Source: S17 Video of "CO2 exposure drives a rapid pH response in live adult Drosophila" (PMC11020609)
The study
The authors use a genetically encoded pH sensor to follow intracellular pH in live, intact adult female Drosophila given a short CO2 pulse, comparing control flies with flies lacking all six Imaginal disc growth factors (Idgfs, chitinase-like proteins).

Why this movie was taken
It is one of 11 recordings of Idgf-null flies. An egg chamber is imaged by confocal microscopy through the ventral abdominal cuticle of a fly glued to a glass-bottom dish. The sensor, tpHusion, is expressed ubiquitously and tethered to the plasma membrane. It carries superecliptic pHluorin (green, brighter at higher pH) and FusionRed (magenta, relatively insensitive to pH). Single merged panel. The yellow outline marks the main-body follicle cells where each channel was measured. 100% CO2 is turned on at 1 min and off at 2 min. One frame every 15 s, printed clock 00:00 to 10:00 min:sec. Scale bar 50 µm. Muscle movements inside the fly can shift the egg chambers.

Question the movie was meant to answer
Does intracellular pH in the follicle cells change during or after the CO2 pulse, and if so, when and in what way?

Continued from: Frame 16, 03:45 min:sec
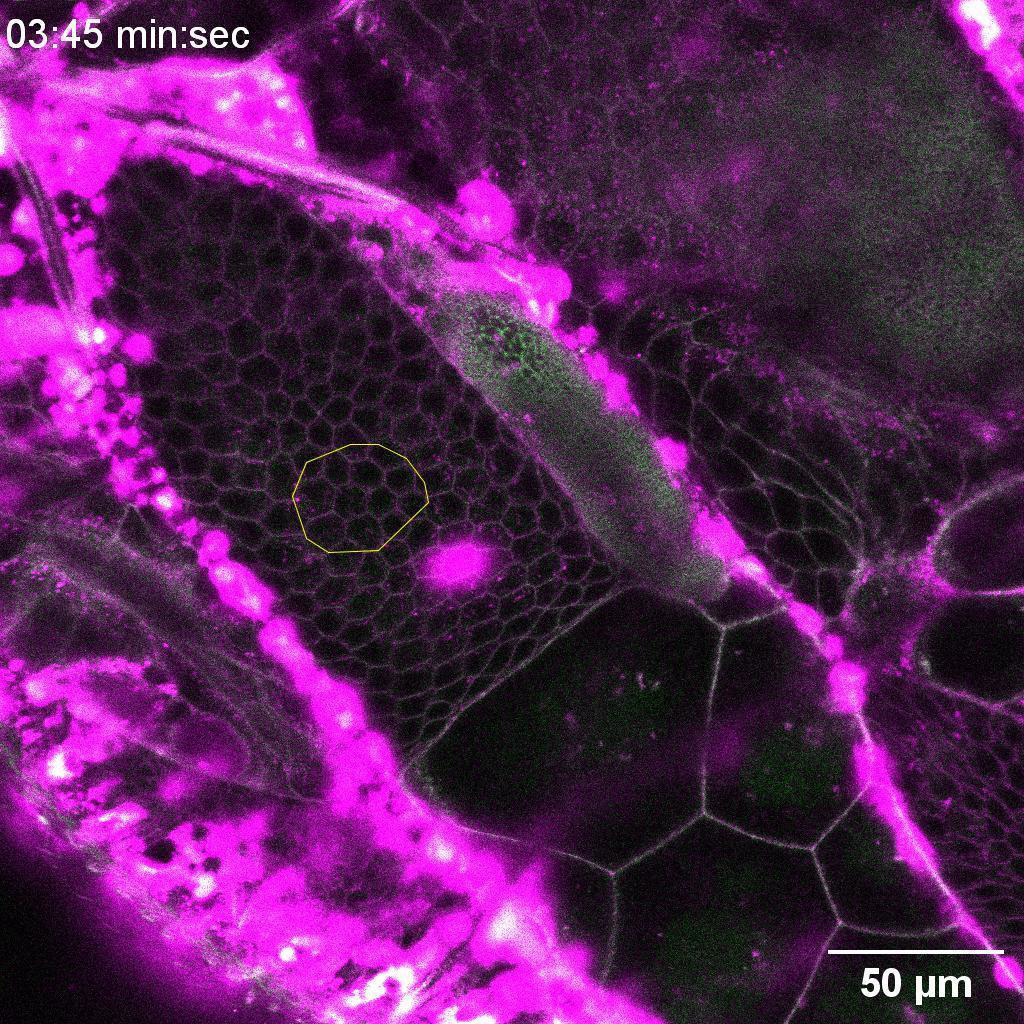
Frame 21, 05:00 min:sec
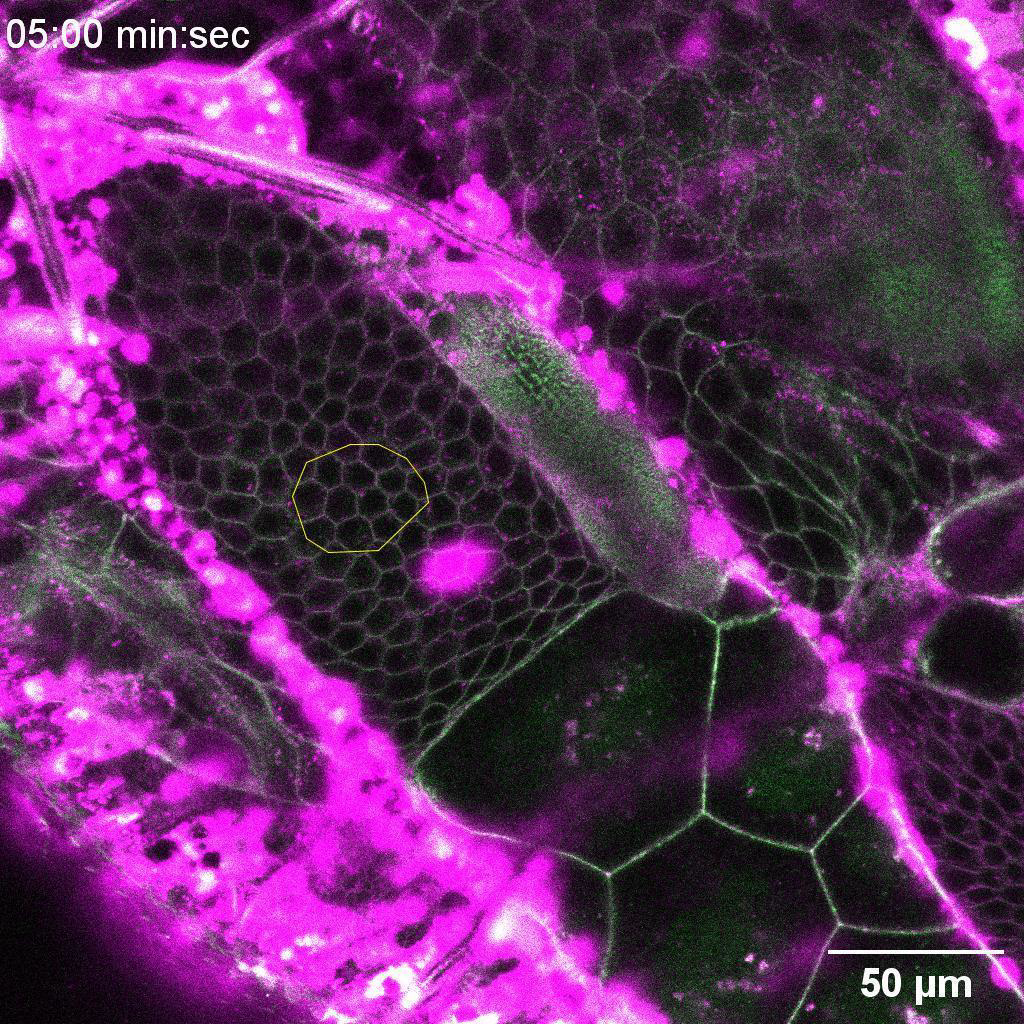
The follicle cells keep alkalinising three minutes after CO2 ended, and recovery now reaches across the ovary. Nurse cell membranes, mixed at 03:45, gain pHluorin step by step and are clearly pHluorin-biased by 04:30–05:00. The measured honeycomb rises alongside them, ending pale; both have regained roughly two thirds of the lost ratio, so the nurse cells look greener mainly because they started so. The fibrous tissue alongside and the stretched cells of a neighbouring chamber brighten in the same way. The main chamber moves only about 1 µm per frame, so focus poorly explains this, and muscle probably remains suppressed.

CO2 washout probably still drives the rise, consuming protons as bicarbonate converts back to CO2. If the cells also exported acid or imported bicarbonate during the pulse, washout should carry pH above its starting value; the ratios are still below it here.

The small-celled epithelium beyond the nurse cells remains FusionRed-dominated, but it was so before the gas. Its ratio has also roughly doubled since shut-off, so it is recovering too, a little behind the nurse cells. The large neighbouring chamber's sharper outlines are probably partly focal.

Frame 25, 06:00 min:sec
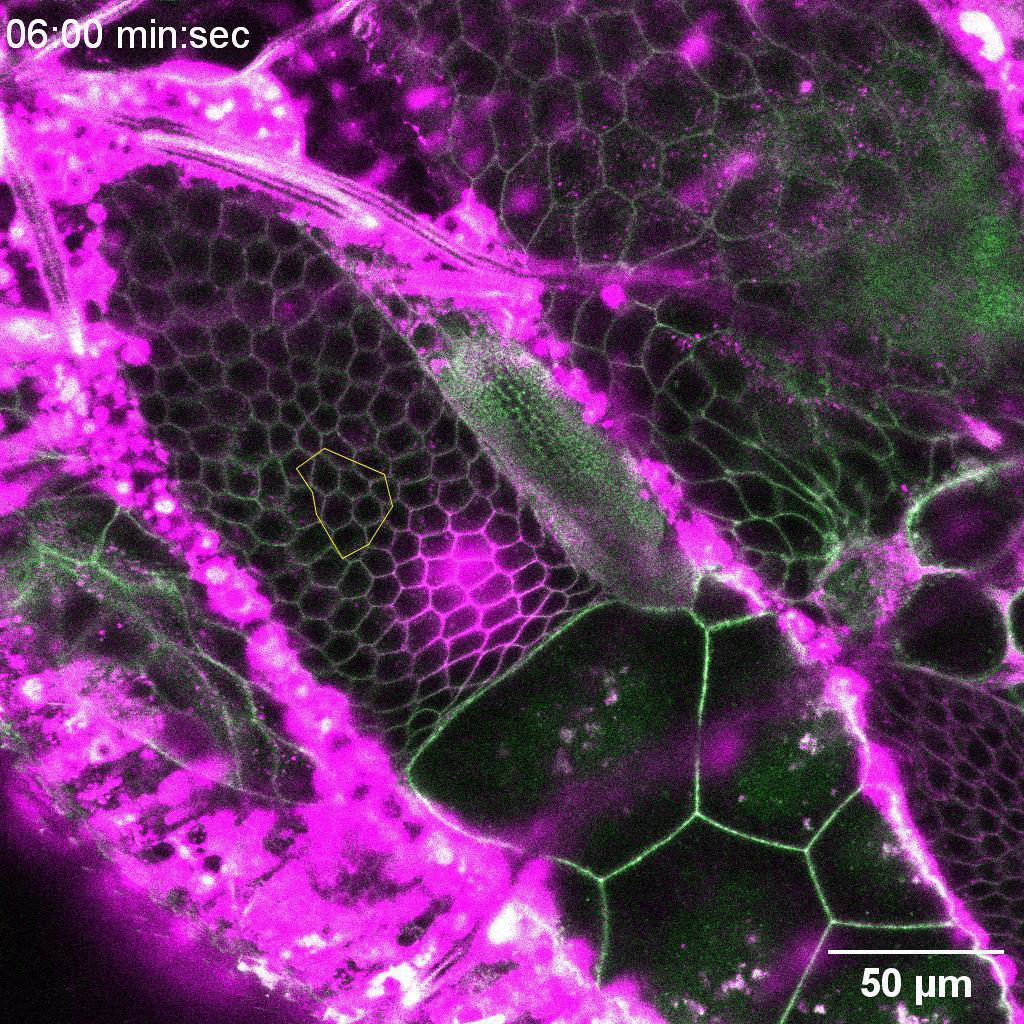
The ovary keeps alkalinising four minutes after the gas. Nurse cell membranes become more strongly pHluorin-biased, and so do the neighbouring stretched cells and, more weakly, the measured follicle cells. Both are still short of their starting ratio, by about 15–20%, so there is no overshoot yet.

Between 05:45 and 06:00 something different happens: a patch of follicle cells about 50 µm across, near the nurse cell border, suddenly gains intense FusionRed-channel signal along its outlines, with almost no added pHluorin. Acidification would dim pHluorin rather than add this light. The patch centres on the compact body I attributed to overlying tissue, which loses its sharp edge, so that body probably ruptured or leaked. Spread over tens of micrometres within 15 s is fast for membrane-bound sensor, but plausible for soluble material entering the spaces between cells. Intact sensor released into neutral fluid should glow in both channels, so the material may be dsRed from the mutant Idgf1 marker, or another red-only fluorophore.

The tissue, nearly still for over four minutes, has begun moving again: follicle cells shift about 2–4 µm and the speckled body about 6 µm. Returning muscle force may have triggered the leak. The measured region avoids this patch, so its ratio should not yet report it.

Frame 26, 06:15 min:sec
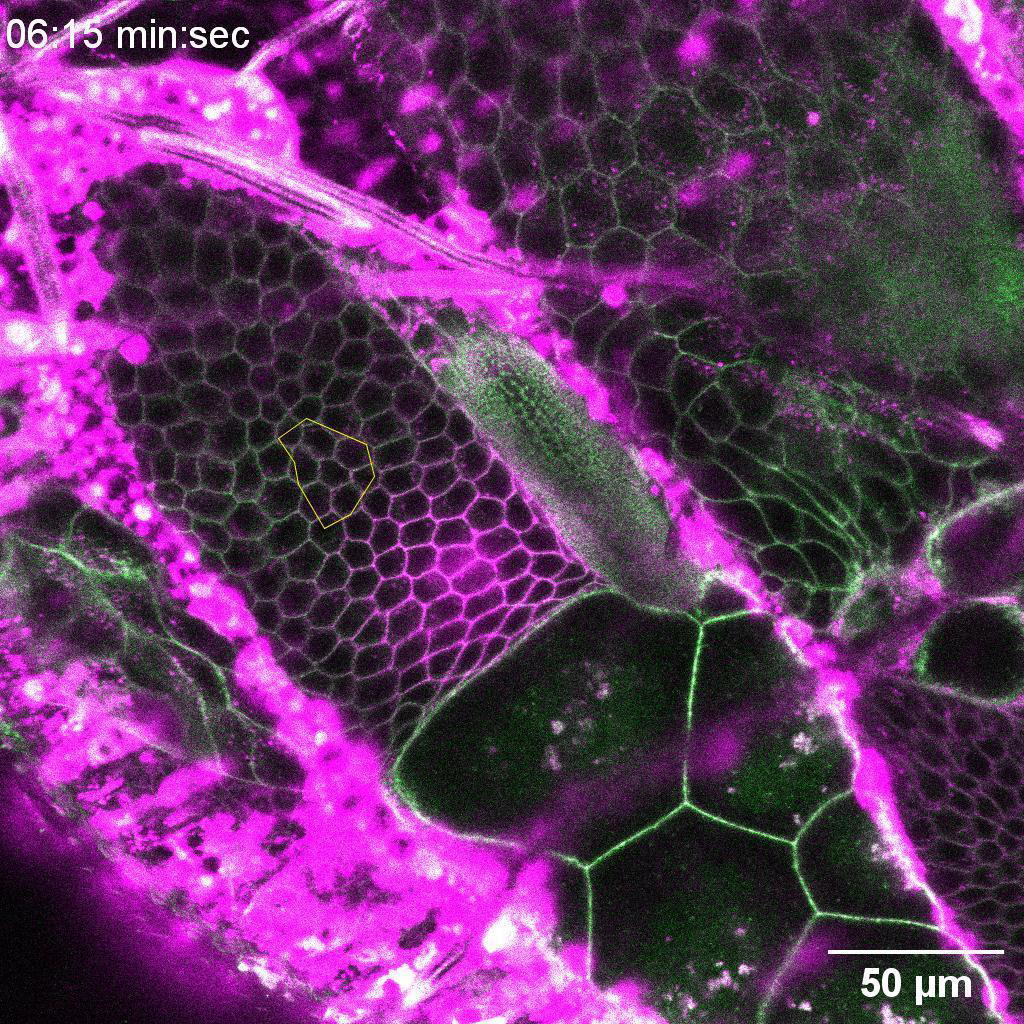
The leaked material appears to be spreading between the follicle cells. Fifteen seconds after the patch appeared, FusionRed-channel signal marks outlines roughly one or two cell rows farther out, while the intense central haze fades. The cell interiors stay dark, which fits soluble material dispersing through the narrow spaces between cells. In Drosophila follicles, junctions between follicle cells are known to open transiently so that yolk proteins can reach the oocyte, although the centripetal cells next to the nurse cells open little (PMC13741950); this movie does not show the route directly.

The haze stays almost in place while the follicle cells slide about 6 µm and the nurse cells 4–5 µm in the same direction. This supports a source in overlying tissue, although that sliding could also contribute to the redistribution. Muscle force probably drives it.

The pH has not visibly fallen again: nurse cell membranes remain strongly pHluorin-biased. In the measured follicle cells FusionRed-channel light rises by about a quarter while pHluorin does not fall, so the leak has already reached them. Their ratio drops for that reason, mimicking acidification.

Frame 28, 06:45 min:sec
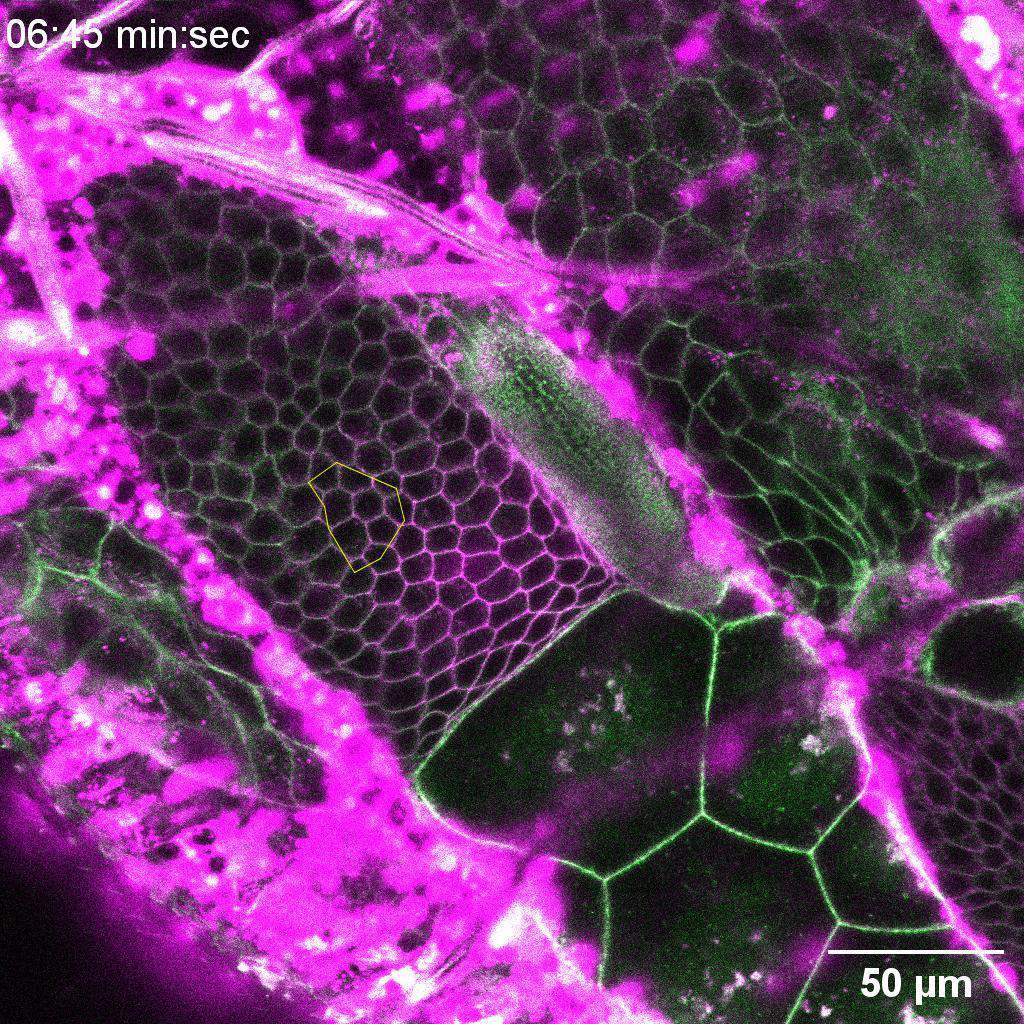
The leaked material keeps dispersing through the follicle epithelium. The central haze shrinks by 06:30 and is nearly gone by 06:45, while FusionRed-channel signal along the cell outlines becomes dimmer in the middle and spreads farther out. A finite release fits better than continued supply. Cell interiors away from the fading haze stay dark, so the material probably lies between cells, within connected lateral spaces, rather than being taken up in bulk.

The measured follicle cells now carry more of it: their FusionRed-channel light is about 45% above its level at 06:00, with pHluorin unchanged or slightly higher, and their outlines look pinker on the side facing the patch. The lower ratio here is therefore leaked signal rather than acidification. Nurse cell membranes and neighbouring stretched cells keep gaining pHluorin, arguing against renewed ovary-wide acid loading.

Muscle force moves the chamber back by 06:30, undoing the previous slide: follicle cells shift about 6 µm and nurse cells 4–5 µm in the same direction, then both nearly stop by 06:45. The follicle layer stays continuous, but this sliding may help redistribute the material.

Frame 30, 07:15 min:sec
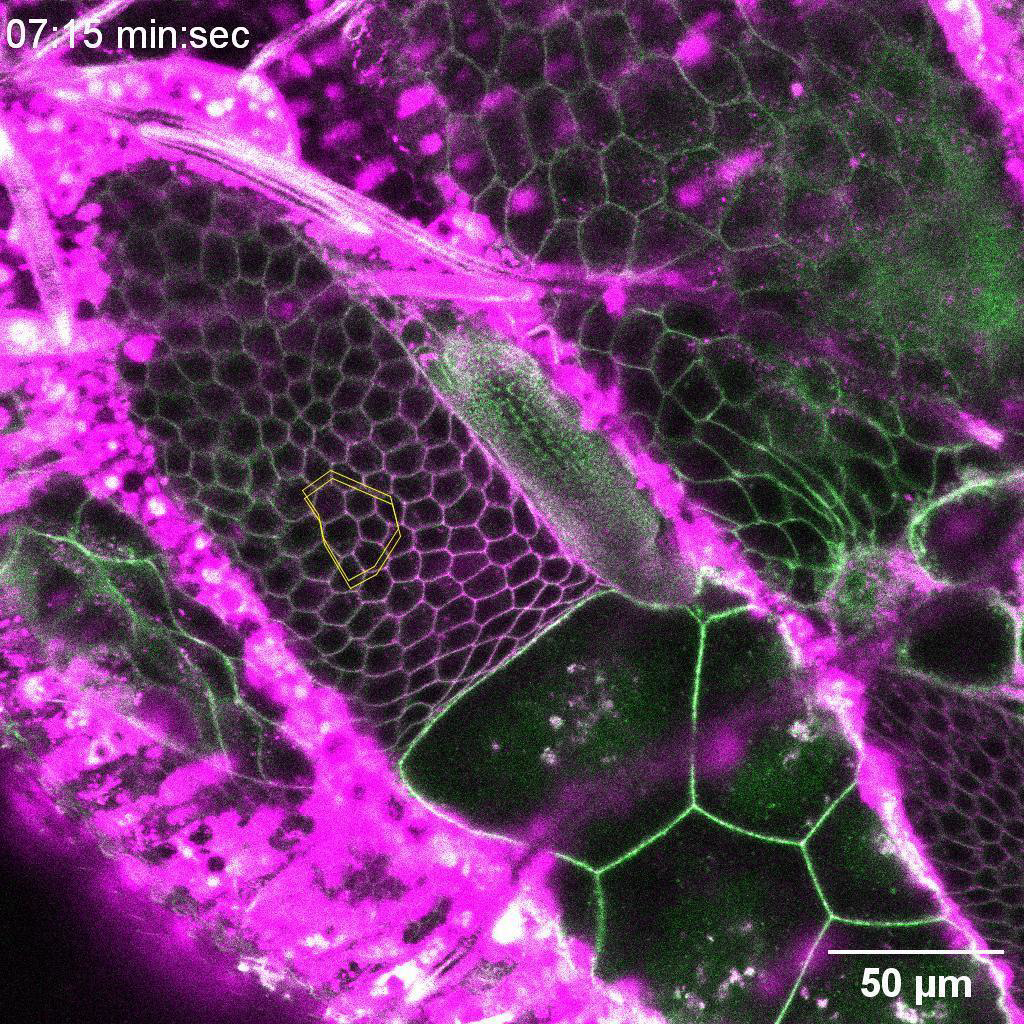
The follicle epithelium is clearing the leaked material where it first appeared. From 06:45 through 07:15, FusionRed-channel signal along the cell outlines near the nurse cell border fades steadily, and the step between affected and unaffected cells flattens. The honeycomb stays sharp, so focus loss is an unlikely cause. A finite amount of material is probably diluting through the spaces between cells and escaping into haemolymph or toward the oocyte surface, though uptake by cells is not excluded.

The measured follicle cells, a few rows away, have not yet started to clear: at 07:00 their FusionRed-channel light is as high as at 06:45, so their ratio is still lowered by leaked signal, and any later rise as it clears could resemble alkalinisation.

Nurse cells, outside the leak, give the cleaner pH record. Their membranes gain a little more pHluorin and reach their pre-CO2 ratio at about 07:15, five minutes after the gas ended.

Muscle or sheath tension still shifts the nurse cells about 2–5 µm and the speckled body about 8 µm by 07:15, without breaking the follicle layer.

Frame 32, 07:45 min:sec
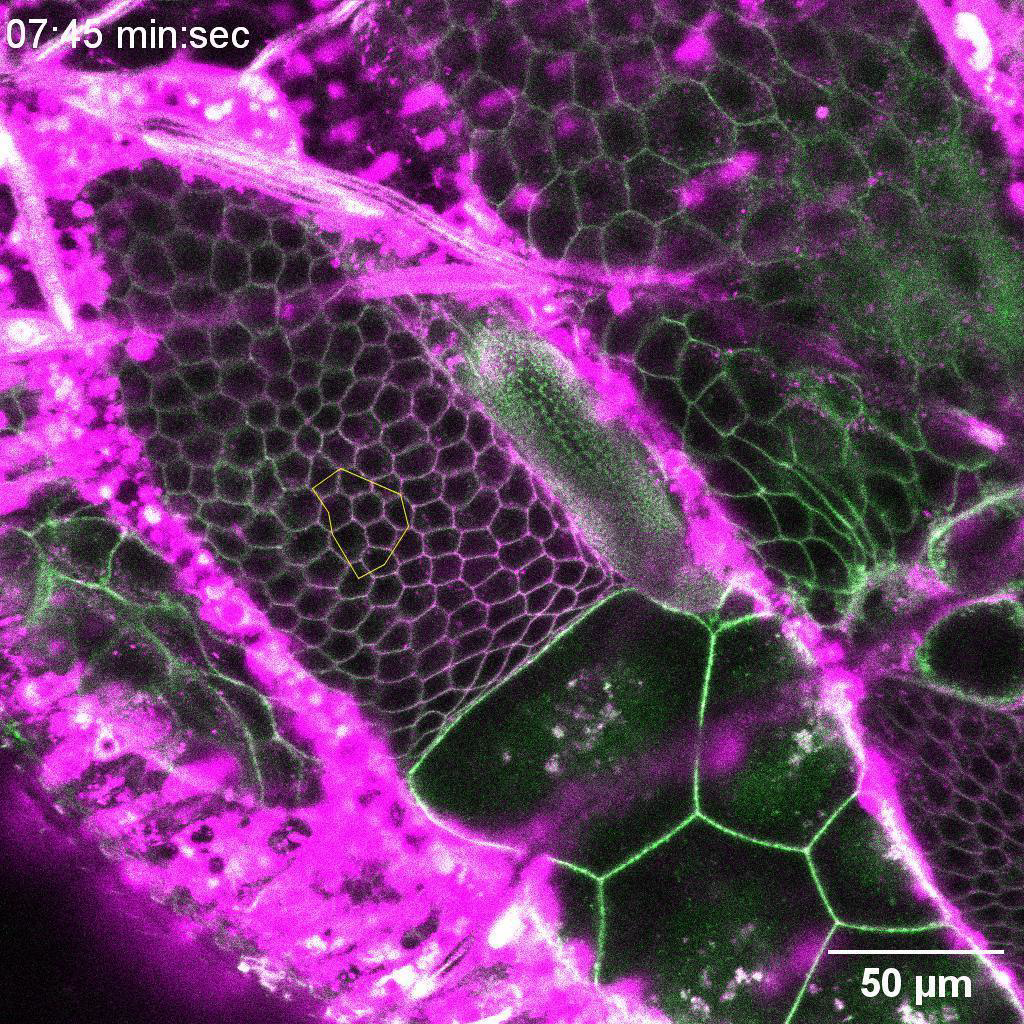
The follicle epithelium continues to clear the leaked material. Outlines nearest the nurse cell border lose more FusionRed-channel signal at 07:30 and 07:45, while cells farther out stay faintly pink, so the gradient is now shallow. This fits the last of a finite release diluting through the spaces between cells. In the measured region, FusionRed-channel light is still well above its level before the leak and pHluorin is not reduced, so residual material still lowers their ratio.

The nurse cells show no clear further pH change: their membranes stay strongly pHluorin-biased more than five minutes after CO2 ended, at about the ratio they had before the gas. Since they lie outside the leak, their steadiness supports a full return to baseline, without a clear overshoot.

Muscle or sheath tension still moves the chamber unevenly. The measured follicle cells and nurse cells shift about 1–3 µm per frame, whereas the speckled body moves roughly 8 µm by 07:30, without a visible break in the follicle layer.

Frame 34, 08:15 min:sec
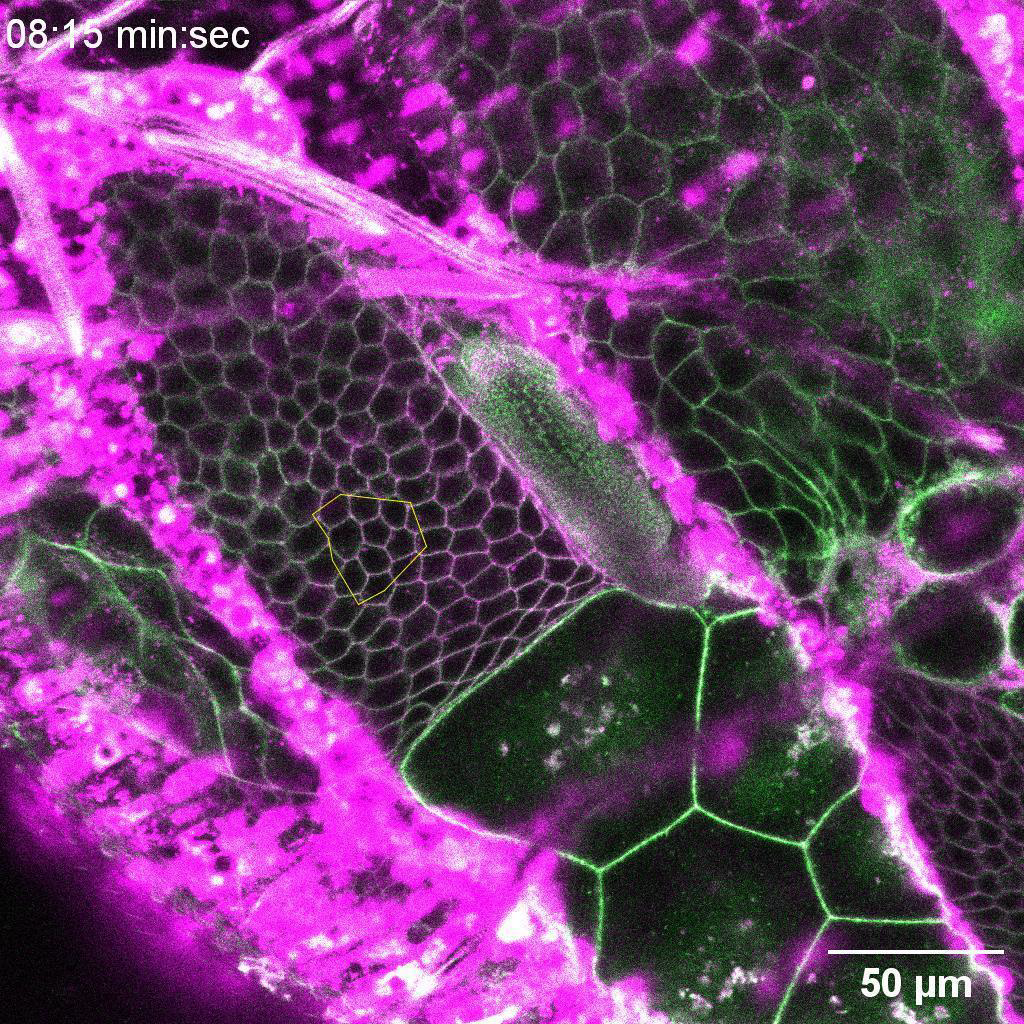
The follicle epithelium is still losing the leaked material, now slowly. Outlines nearest the nurse cell border fade from pink toward pale between 07:45 and 08:15, and the gradient across the layer nearly disappears. The outlines stay sharp, so dilution or escape of a finite release still fits better than defocus. Measured outlines look pale and mixed; any small rise in their ratio could reflect clearance rather than alkalinisation.

Nurse cell membranes remain strongly pHluorin-biased without an obvious step, so pH appears level six minutes after the gas ended, with no sign of a second acidification.

Muscle force remains the main source of change. The tissue moves modestly by 08:00, then more by 08:15: rounded cells of the neighbouring chamber slide roughly 12–13 µm toward the nurse cells, and its stretched cells move with them, while the nurse cells move only about 2–4 µm. The newly visible cell outlines there probably entered the focal plane, so they are not evidence of a pH rise.

